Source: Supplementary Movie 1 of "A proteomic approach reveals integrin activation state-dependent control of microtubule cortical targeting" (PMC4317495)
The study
The authors use antibodies that hold β1 integrin, a cell adhesion receptor, in either an active or an inactive conformation. They compare the proteins associated with each state and examine microtubules in cells spread on these antibodies.

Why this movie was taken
It is part of the live imaging of microtubule dynamics. A human U2OS cell is plated on the stimulatory antibody (12G10), which stabilizes active β1 integrin; a companion movie uses an inhibitory antibody. Cells expressed the GFP-tagged microtubule-binding domain of ensconsin (labels microtubules) and Lifeact–RFP (labels actin). Only the GFP channel is shown, with inverted contrast: darker means more GFP signal. The actin channel, used by the authors to define the cell edge, is not shown. Single panel, spinning disk confocal, ×100 objective, serum-free medium, 37 °C; cells were plated for 30 min before imaging. Frames are 10 s apart; 85 frames would span about 14 min. No clock or scale bar is visible in the frames supplied.

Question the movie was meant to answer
How do microtubules behave over time, particularly near the cell periphery, in a cell on the stimulatory antibody?

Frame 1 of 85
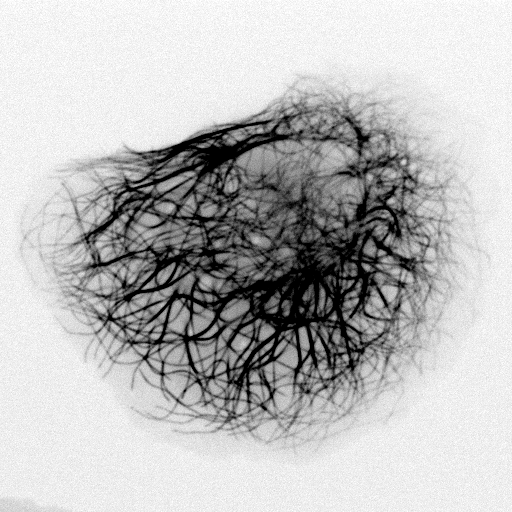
This U2OS cell sits well spread on an antibody that holds β1 integrin active, so its adhesion receptors are engaged beneath an already extensive microtubule array; whether it is still spreading or has begun to pull back cannot be told from one frame. Microtubules are polar tubulin polymers. Their plus ends usually point outward, switching between growth and shrinkage. In other cells they are captured and stabilized by cortical complexes beside integrin adhesions, recruited there by the talin-binding adaptor KANK1 (PMC4995097). The movie asks whether microtubules reach and persist at the periphery when integrin is kept active; one frame cannot show that.

The ensconsin domain binds along the microtubule lattice, so it reports whole polymers, not just growing ends. About 30 min after plating, the cell already has a dense array. Thick bundles skirt a paler oval, probably the nucleus, and converge beside it, perhaps near the centrosome. High probe levels may contribute to this bundling.

Toward the periphery, bundles give way to single, curved microtubules. Along the lower margin many end short of the edge, leaving a lamella marked only by faint haze, probably unbound probe. In the lobe at the left, microtubules extend further and some bend along the margin, whereas along the straighter upper-left side bundles run parallel to the edge. The array is thus extensive but unevenly deployed at the periphery.

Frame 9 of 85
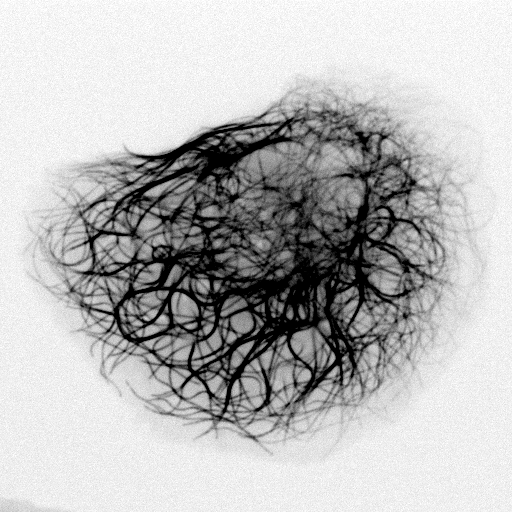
The microtubule array is being mechanically remodelled and, at its periphery, already carried slowly inward rather than spreading. Over about 80 s, bundles between the nucleus and the lower-left margin bend, shift sideways and merge. Several straighter or gently curved segments become broad arcs enclosing open meshes, including a large rounded loop that takes shape gradually and is clear by the end. Bundles to the right of the nucleus also curl more tightly. Because thick bundles change shape while remaining intact, bending and lateral movement explain this better than wholesale disassembly and regrowth. Motor-driven sliding, actomyosin flow or growth against resistance could supply the compression, and crosslinking, perhaps helped by the probe, could join neighbours. This channel cannot separate these causes.

The dense perinuclear hub and the upper-left bundles stay largely in place. Along the lower and lower-left periphery, however, filaments drift toward the cell centre at roughly 3% of the centre-to-edge distance per minute. The total area of the array is nonetheless unchanged, and a few tips reach into the lower lamella, so growth at the outer ends probably replaces what is carried in. Most tips still stop short of the edge; lasting capture there is not yet shown.

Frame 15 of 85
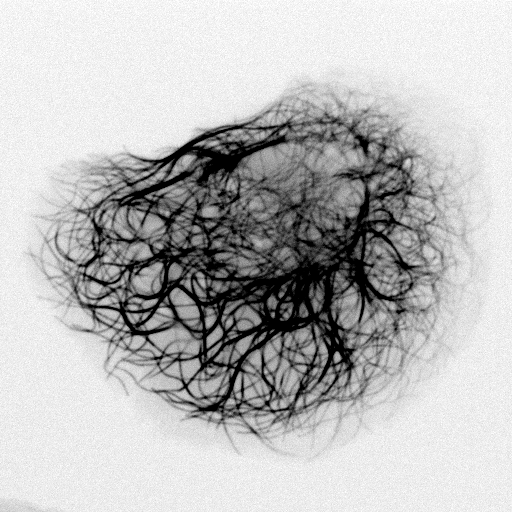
The microtubule bundles keep changing shape, and the curvature they had built up turns out to be reversible. Within about 60 s, the large rounded loop in the lower-left cytoplasm opens into a shallow arc, while the neighbouring curved bundle straightens and swings down toward the margin. The change is stepwise but continuous, with thick bundles remaining recognisable for most of it, so elastic straightening or lateral sliding is more likely than wholesale depolymerization. Probably the forces or crosslinks holding the loop bent have shifted, though local breakage or loss of individual filaments inside a bundle would be hard to see.

At the lower margin, the reach of the array hardly changes, but its outermost filaments do: some tips seen earlier are gone or moved, and others now curve along the edge of the lamella. This fits growth and shrinkage combined with deflection near the cortex, not yet durable capture. The upper-left bundles remain in place, suggesting regional anchorage or constraint.

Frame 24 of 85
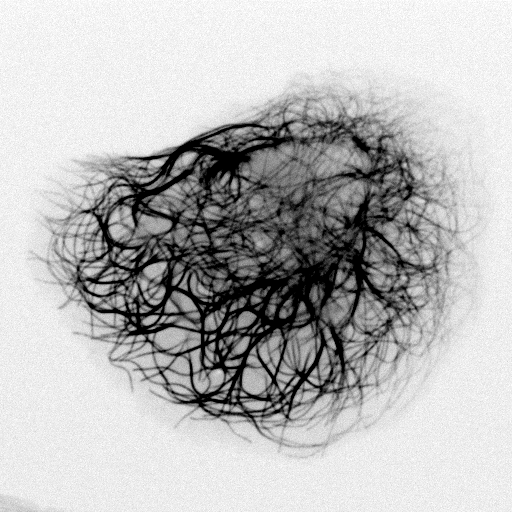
Bending now spreads into the upper-left bundles, which had seemed anchored. Over about 90 s, the hub beside the nucleus hardly moves, but the outer part of the thick bundle leaving it changes from nearly straight to curved and hooked, swinging inward over several frames. This suggests a bundle held near its base and compressed or dragged farther out, by motors, actin flow or growth against resistance. The regional constraint I proposed therefore applies mainly to the hub and the bundle bases.

Below the nucleus, a V-shaped bundle flattens and neighbouring bundles draw into parallel strands around a junction that persists, consistent with sliding and crosslinking. The large loop right of the nucleus also opens.

At the lower margin, several microtubules sweep in long arcs along the edge, and fewer tips point straight outward. Growing ends are probably being deflected by the cortex. The array no longer holds its ground: peripheral filaments keep moving inward, the lower-left limit of the probe haze recedes with them, and the array loses about 3% of its area. Inward transport, with the cell margin probably drawing back too, now slightly outpaces growth, and individual tips cannot be followed well enough to show capture.

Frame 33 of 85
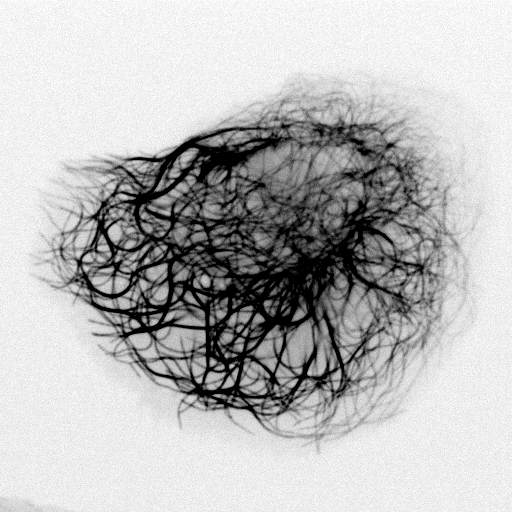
The bundles below the nucleus are being gathered rather than extended. Over about 90 s, neighbouring strands converge on the persistent junction there, which thickens into a dense node ringed by tight loops, while the cytoplasm to its right opens into a sparser gap. Transport of existing polymer, by motor-driven sliding or actomyosin flow plus crosslinking, explains this more simply than new assembly, although local loss could help clear the gap. The upper-left hub holds its position, but the short bundles splayed beneath it become less distinct, and the outer bundle's hook deepens into a broad curve.

At the lower margin, the microtubules still run along the edge, and only a few tips protrude. The outermost arcs travel inward broadside as recognisable lines, at the same pace as the filaments behind them, so they are being carried rather than shortened from their ends. Flow of the actin cortex is the likeliest carrier; dynein is another candidate, since it drives a rearward flow of microtubules in neurites (PMC9635824). In the left lobe, inward movement is somewhat slower and fine ends point outward a little more often than they curl along the margin. Peripheral behaviour thus remains regional, without durable capture.

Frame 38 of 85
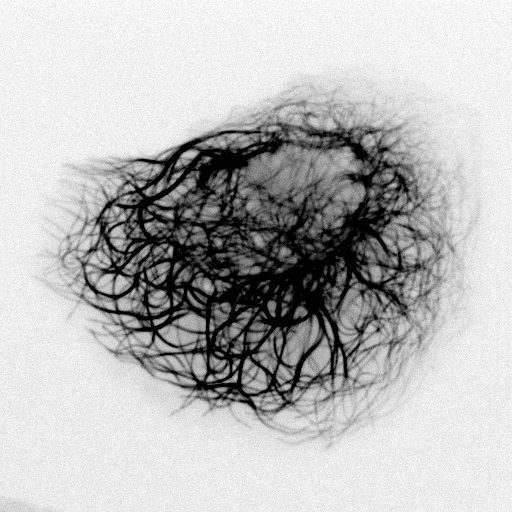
The array is still being drawn together below the nucleus, and its periphery keeps creeping inward. Over 50 s, strands below the nucleus pack more tightly into the node, yet the loop beneath it and the long bundles running from it toward the margin survive, as expected if existing polymer is sliding and crosslinking. To the left, a nearly straight bundle bows and loses its clear span to its neighbour within about 20 s, through bending, detachment or local breakage.

Microtubules outline the nucleus more sharply in the last frame, especially on its right side, but the cell is slightly out of focus in that frame and in another just before it. A brief shift of focal plane therefore explains the outline better than a cage of microtubules gathering there. Bundles hang beneath the upper-left hub again, so their earlier fading was probably not permanent loss.

At the lower margin, a hooked tip disappears while others project nearby; the outer arc survives but moves slightly inward with the filaments behind it. In the left lobe, fine ends curl more again. Individual tips turn over or move; durable capture remains unshown.

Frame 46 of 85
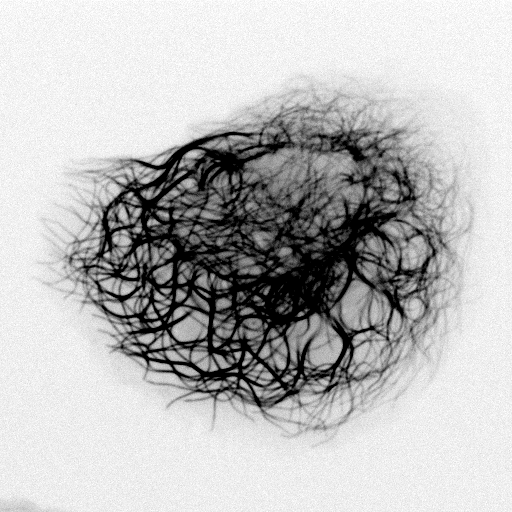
Existing microtubules below the nucleus are now crumpling together as well as gathering. Over about 80 s, the loop beneath the node progressively fills with curled strands and contracts into a dense, basket-like knot. A long bundle running from it toward the margin bows sideways around a clear patch while staying continuous, as a held filament would under compression. Motor sliding or actomyosin flow probably supplies the load, with crosslinking retaining the tangle. An upright bundle nearby stays nearly straight, so the load is local.

The nucleus's right-hand outline is loose again as a thick bundle extends away from it, as expected if the sharp outline was a passing focus effect.

In the left lobe, the large round loop gives way to shallower arcs, and fine ends still reach outward. At the lower margin, a few new tips project beyond the edge-parallel bundles, but the outer arc is carried further inward and the array as a whole loses about 3% of its area. Inward flow along the periphery continues at its earlier pace, so new growth only partly offsets it, and the crumpling interior may be where some of the transported polymer accumulates.

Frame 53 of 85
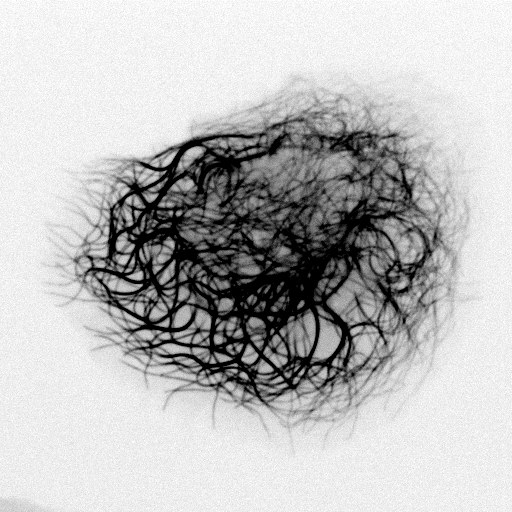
The knot below the nucleus is now loosening, so crumpling, like the earlier looping, is at least partly reversible. Over 70 s its packed core opens into distinguishable strands, and a short curved bundle beneath it becomes part of a long bowed arc joining the knot to the lower margin. Stored bending, motor sliding or fewer crosslinks could spread the strands, though some polymer may also have been lost.

To the left, a bundle beside the clear patch curls progressively into a hook. The upright bundle I used as evidence for local loading keeps its shape at first, then loses its long straight span near the end, by bending or partial breakage.

At the lower and lower-left margins, fine microtubule ends project separately beyond the thick bundles, several pointing outward; the left lobe also keeps a fringe of outward ends. Two of the lower-left ends can be followed through the whole 70 s and stay within a narrow zone, while another appears and lengthens outward near the end. Growth is therefore probing the lamella while bundles behind keep flowing inward. These ends persist for about a minute, but nothing here shows whether they are captured at the cortex or simply balance growth against inward drag.

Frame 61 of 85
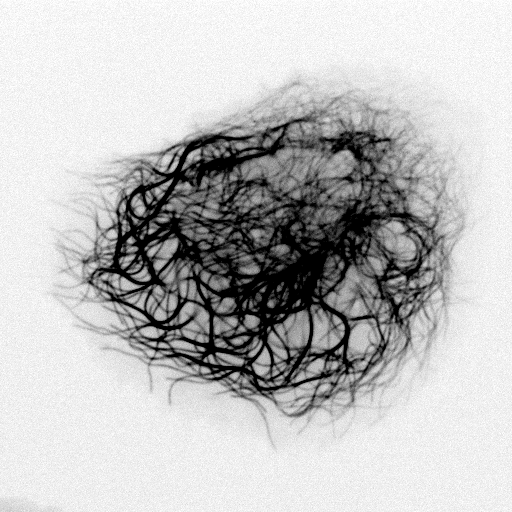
The array is tightening again: bundles below the nucleus re-pack while the bundles around it become better aligned. Over about 80 s the node, which had loosened, becomes a denser wedge, and the short hooked bundles beneath the upper-left hub are drawn into one thick strand along the nuclear edge. Thick bundles mostly stay continuous, so sliding plus crosslinking probably does this, with motors or actin flow supplying the force. Farther out, the mesh of crossing arcs is rearranged through short-lived small loops, while thick bundles near the lower margin join into a smoother band parallel to the edge.

The outward fringe noted earlier is not generally maintained. In the left lobe, its ends pull back slightly, and at the lower margin one projecting end disappears late, by shrinkage or inward movement. Two others, or ends replacing them, remain at nearly the same places, one reaching slightly farther out. Some tips may therefore persist for tens of seconds, but without the actin-defined edge, capture there remains unproven.

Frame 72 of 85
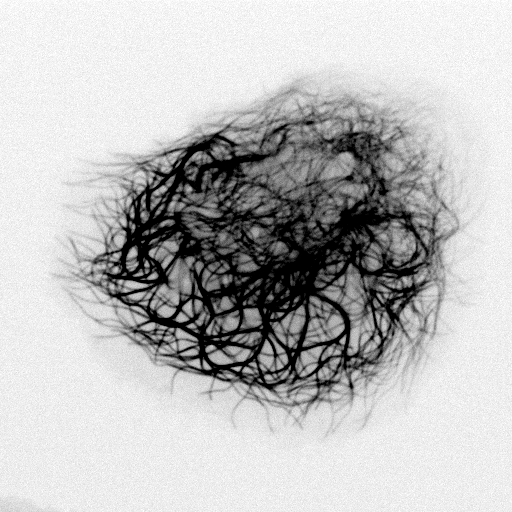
The bundles are coming apart again, so the alignment and packing seen earlier were another passing phase. Over about 110 s, the thick strand leaving the upper-left hub loses its continuous outer span and is replaced by several thinner, splayed bundles. The wedge below the nucleus loosens at its lower edge into a mesh, though its core persists. Near the lower margin, the smooth edge-parallel band buckles: a U-shaped loop forms about halfway through, then broadens, while the angular bundle to its right relaxes into an arc. Continuous bending again favours sliding and compression of existing polymer, but the splaying could also involve fewer crosslinks, and some filaments may have broken or been lost.

At the lower margin, the longest projecting end shortens a little, regrows and stays close to its farthest reach for about 80–90 s, then withdraws in the last 20 s. A hooked neighbour also keeps its end throughout, but slides slowly inward. Individual tips can thus persist for more than a minute while the bundles behind flow past or drag them; that suits balanced growth and drag, with transient capture possible. More short ends now point outward beside them, yet the array as a whole again retreats, by about 2% of its area.

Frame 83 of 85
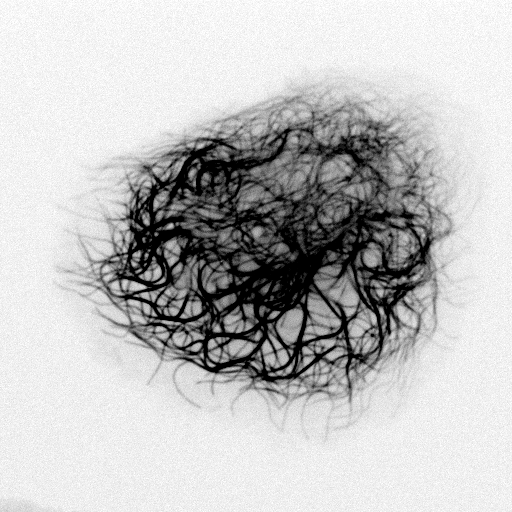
The bundles keep reshaping in place, but one now thins and loses continuity, so bending of intact polymer cannot explain everything. Over about 110 s, the thick arc below the node on its right thins, becomes angular and loses its upper span about halfway through; a straighter, thinner strand then links the node to the surviving lower segment. Unbundling, breakage or partial depolymerization could break the span, with sliding or regrowth restoring the link. The node meanwhile realigns into a sharper-edged wedge as the dense patch to its upper right disperses, and bundles beneath the upper-left hub curl into tight loops, as under compression.

At the lower margin, the persistent hooked microtubule resumes growth and lengthens steadily along the margin over the second half of the interval, and two other single ends reach about as far as before. Thick bundles meanwhile shift inward, ends on the upper-left side withdraw slightly, and the left lobe keeps its outward fringe although its base draws back. The array loses almost 4% of its area, the largest fall between notes so far, so vigorous growth of single ends coexists with retreat of the array. Exploration persists regionally, without demonstrated capture.

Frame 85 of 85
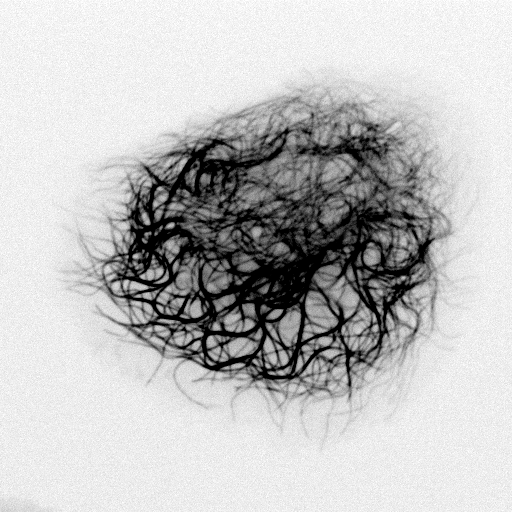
The microtubules are still exploring the lower lamella, and over these last 20 s single ends can be followed briefly. The long hooked microtubule keeps its curve while its tip extends slightly along the margin, and another lengthens outward in both steps. A short neighbour loses its outward-pointing end, by shrinkage or deflection. Plus-end growth probably drives the extensions, since the bundles behind move inward, not outward, though sliding could contribute.

Inside, the strand that had just rejoined the node to the lower bundle bows, so that link is still under load. The node's upper part narrows and its lower part loosens into separate strands, consistent with sliding and weaker crosslinking.

Across the movie, this cell on active-integrin antibody keeps a dense, continually bending array whose periphery flows steadily toward the centre. The array ends about 15% smaller than it began, while an exploratory fringe regrows into the lamella it leaves. Some ends persist for a minute or more; durable cortical capture is not shown, and this channel alone cannot show how far integrin activation controls any of this.

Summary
Microtubules here form a bundled, mechanically loaded network that flows steadily toward the cell centre while single polymers regrow into the lamella. At the start, straight bundles left a hub beside the nucleus, and curved microtubules ran outward, many bending along the margin. By about 4 min (frame 24), interior bundles had bent into arcs and microtubules swept along the lower edge. Bundles below the nucleus gathered into a node and crumpled by 7.5 min (frame 46), opened partly by about 8.7 min, repacked by 10 min (frame 61) and loosened again by about 12 min. Throughout, filaments at the lower periphery moved inward at about 3% of the centre-to-edge distance per minute, less at the sides and very little along the top. The array held its area for the first 2–3 min, then shrank by about 15% by 14 min, and the probe-marked cell margin receded at the left and lower left but little at the lower right. Most bundles stayed continuous, so transport and bending dominate, probably driven by actomyosin or motors, with some breakage or depolymerization likely. The array front retreated less than its filaments travelled, so outer growth replaced part of the polymer carried in.

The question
The movie answers it partly. In this cell, peripheral microtubules stay numerous but are continually carried inward and renewed, with net retreat. Some ends persist: two at the lower left from about frame 46 to beyond 53, one of them until it resumes growth after frame 74, and the longest end until it withdraws at frames 71–72. Single ends still reach about as far at the lower margin as at the start (frame 85), but less far at the lower left and left. Durable cortical capture is not shown. The one companion cell on inhibitory antibody has many fewer visible microtubules, and its array also shrinks before it drifts out of focus, so retreat is not peculiar to active integrin. One cell each cannot show an integrin effect; growth rates and distance to the edge need tip tracking and the actin channel.

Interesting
1. The inward flow is strikingly steady in speed, unlike the interior bending. I am confident of the flow, not its motor: actin retrograde flow is likeliest, but dynein drives microtubule retrograde flow in neurites (PMC9635824). Test with actin-flow measurement, photomarked tubulin, blebbistatin and dynein inhibition.

2. Some single ends hold their place for a minute or more while bundles flow inward behind them. Growth may simply match drag, or ends may be briefly captured beside adhesions by KANK1-linked complexes (PMC4995097). Confidence in the persistence is moderate. Test with EB3 plus an adhesion marker, and KANK1 depletion.

3. The node below the nucleus tightens and loosens irregularly, without a clear period, and the upper-left hub, radial in frame 24, becomes a strand by frame 61. One may be the centrosome and the other a gathering point for transported polymer. The rearrangement is clear but the identities are guesses. Test with a centrosome marker, nocodazole washout and lower probe expression, since the ensconsin domain may promote bundling.

